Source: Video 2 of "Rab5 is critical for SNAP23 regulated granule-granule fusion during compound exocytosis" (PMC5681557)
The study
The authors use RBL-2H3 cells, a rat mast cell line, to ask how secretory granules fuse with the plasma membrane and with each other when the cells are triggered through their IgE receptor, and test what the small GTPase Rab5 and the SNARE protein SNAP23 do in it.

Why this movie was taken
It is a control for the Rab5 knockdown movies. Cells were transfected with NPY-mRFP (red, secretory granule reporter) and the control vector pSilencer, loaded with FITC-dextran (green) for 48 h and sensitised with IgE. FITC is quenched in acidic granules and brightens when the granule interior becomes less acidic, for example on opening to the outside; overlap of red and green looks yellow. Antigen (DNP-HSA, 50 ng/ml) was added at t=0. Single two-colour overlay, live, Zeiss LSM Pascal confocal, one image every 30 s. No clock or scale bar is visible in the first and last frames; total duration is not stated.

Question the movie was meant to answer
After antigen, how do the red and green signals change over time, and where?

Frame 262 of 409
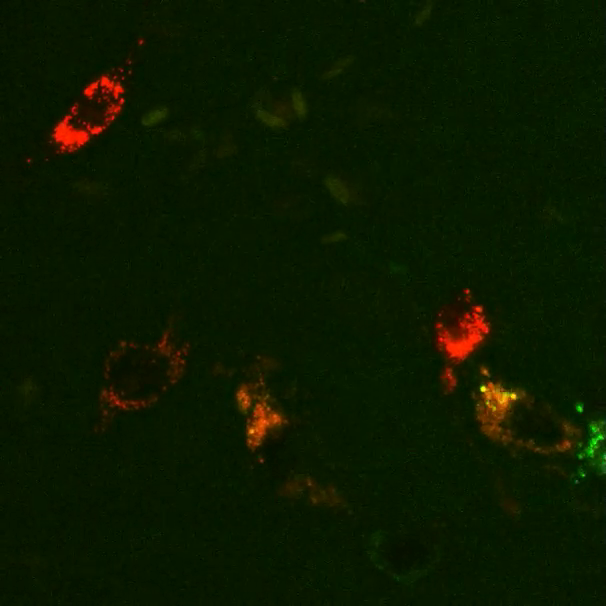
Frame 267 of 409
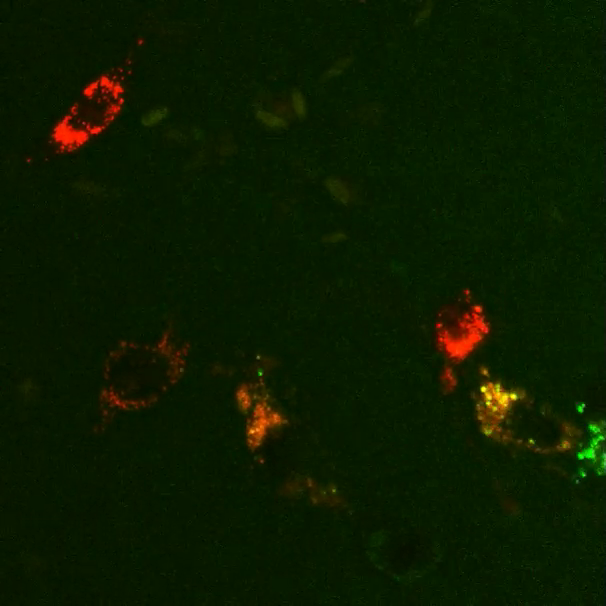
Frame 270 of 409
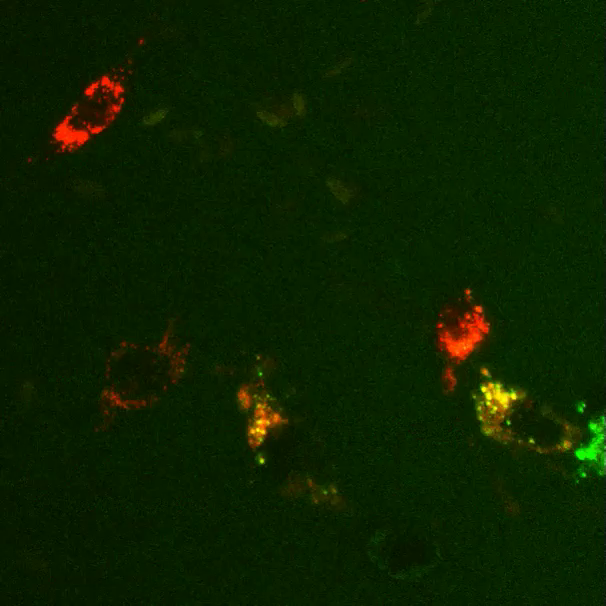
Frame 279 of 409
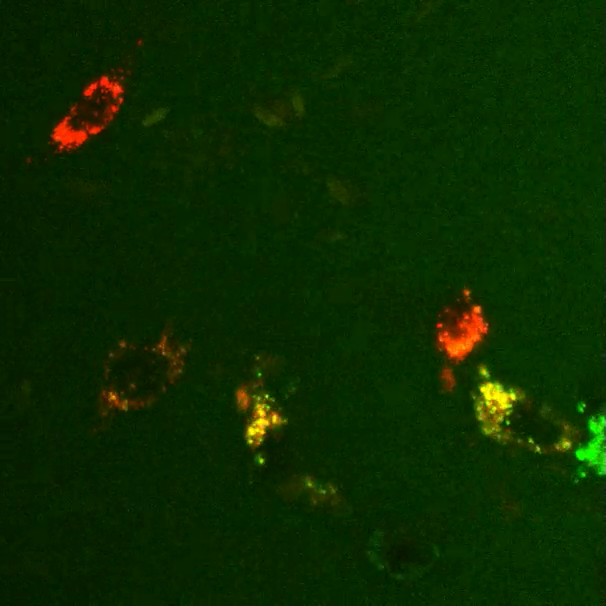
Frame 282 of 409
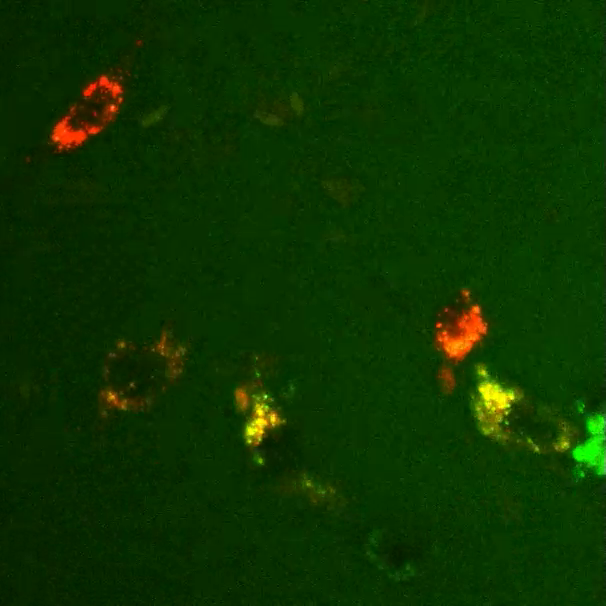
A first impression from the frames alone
Cells that are silent for over 30 min respond within about 4 min of each other, roughly following the medium gradient. The frames show a long shared silence and then recruitment broadly from the side of the FITC-rich neighbour toward the far, spindle-shaped cell. Independent antigen responses are known to vary in delay from cell to cell, so this compression in time suggests a common late trigger (inference). The order is imperfect: the rounded cell lies right beside the first responder yet lags behind the more distant central cell, so individual thresholds or poor dextran loading must also matter. A travelling ATP signal or antigen front is possible but unproven.

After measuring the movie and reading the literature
Mast cells wait, then all respond together
In one field, after 25 to 30 minutes of silence, all eight measured mast cell regions brightened within about four minutes, roughly from right to left, while released green dye was already building up in the medium; what set them off was not tested.

What set the cells off was not tested, and cannot be from these files. What can be measured is when they responded, and it is striking but in one field only.

The file holds each image about four times, leaving 102 real images. To image 63 granule FITC in all eight measured regions is flat or drifting slowly. Then 8 of 8 brighten within seven to eight images: the FITC-rich cell at the right edge first, then the first yellow cell, the rounded and central cells together, the ring cell, and last the spindle and unlabelled bottom cells. By mean intensity the spindle cell does not pass the criterion, so 7 of 8 is the stricter count. The lagging rounded cell reported by the first reader is not seen.

Onset follows distance from the right (rho 0.83 or 0.76 by two measures), but starting brightness at least as well (-0.86, -0.79). Position and dye loading cannot be separated with eight regions.

The medium adds something. Its FITC grows exponentially from about image 49, e-fold about five images, long before a visible cell responds. During recruitment it has a near-planar gradient from the right, fitted better than by a source at the FITC-rich neighbour. The dye therefore probably comes from outside the field (inference). Against a simple trigger front, the gradient is shallow until after the first cells respond, and the medium level at onset ranges from 25 to 53 grey levels.

I favour a common late trigger (about 65%), most simply antigen or conditioned medium arriving late in an unmixed well. The one other control movie has bright granules by 3-4 min, on a different microscope. A secreted signal remains possible. Cell-wide alkalinisation without secretion is also not fully excluded: NPY-mRFP does not fall as FITC brightens, and it also rises under NH4Cl in the knockdown movie. However, red rises in the FITC-rich neighbour and in debris too, so green spill probably contributes. NH4Cl left the medium dark there, so it does not explain the medium signal here.

The paper already plots the essentials: Fig S2b shows flat traces, a joint rise at about 25-27 min and the earlier exponential medium signal. Its axis implies about 24 s per image, so 'over 30 min' should be 'about 25 to 32 min'. Only the planar gradient and cell order go beyond it. None of the five other movies repeats the event, and only Video 6 was measured. The practical caution (inference) is that the contrast between Videos 2 and 6, one field against one cell, could partly reflect a late well-wide event rather than Rab5 alone.

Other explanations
1) Signal (such as ATP) from the first responders in view. For: neighbour first, graded order. Against: medium FITC rises 15-20 images before the neighbour and the later gradient is planar, not centred on it. No blockers. A source outside the field is not excluded. About 15-20%.

2) Independent cells with similar long delays. For: nominal antigen at t=0; n=8. Against: tight window after a long lag, directional order. About 20%.

3) Detection order: bright cells cross threshold first. For: rho -0.86 and -0.79 with starting brightness. Against: onset scaled to own rise still spreads 7-8 images, and the dimmest (ring) precedes the bottom cell. Likely contributes to the order (about 50%); does not explain the shared silence.

4) Non-secretory alkalinisation (undeclared base or bath change). For: granule-wide, sustained brightening; red does not fall (ring 44 to 66, central 104 to 137, first 87 to 121), as with NH4Cl in Video 6 (61 to 78). Against: NH4Cl left the medium flat in Video 6; the first events are single granules; no addition stated. About 10%. Caution: the neighbour, with little red label, also rises in red (21 to 46) as its green rises, and debris red rises too, so part of the red rise is probably green spill. The red rise cannot by itself show alkalinisation.

5) Gain or drift: excluded as main cause. Focus: debris fades, so a small shift is possible, but it would not brighten cell-free medium.

6) Glare from the right-hand cell: rejected; the top right corner rises as much, and a plane beats a radial fit.

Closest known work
Nearest paper opened: PMC5681557 (the source). Same movie; plots silence, joint rise and medium FITC. Left as new: only the planar right-to-left medium gradient and the cell order, which is confounded with brightness.
PMC4854833 (P2X7 in human mast cells; opened by keyword search only, no match for wave, paracrine, autocrine, neighbour): abstract considers ATP-driven degranulation, no travelling recruitment found.
PMC6048188 (bioluminescence imaging of single mast cell degranulation; opened by keyword search only, no match for delay, onset, neighbor): same process, no order between cells found.
Not opened, abstracts only: PMC4133723 (antigen calcium oscillations in RBL), PMC6829402 and PMC8870111 (ATP with PGE2 in mast cells), PMC5640625 (astrocyte calcium waves by diffusing ATP).
From memory, a lead and not a test: ATP-borne calcium waves between rat mast cells, reported in the 1990s.

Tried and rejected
Treating file frames as images (each held about 4 times). Rounded cell's brightest-1% onset: box includes the first cell's leading granule. Spindle mean excess: never passes 5 SD, affected by red-channel spill and rising background. Radial source at the neighbour: worse fit than a plane. Gain change: debris fades. A single medium-level threshold for cell onset: fails, 25 to 53 grey levels. Seven literature searches (cell-to-cell spread, onset delay, FITC imaging, Rab5 compound exocytosis): no matching report of ordered recruitment.

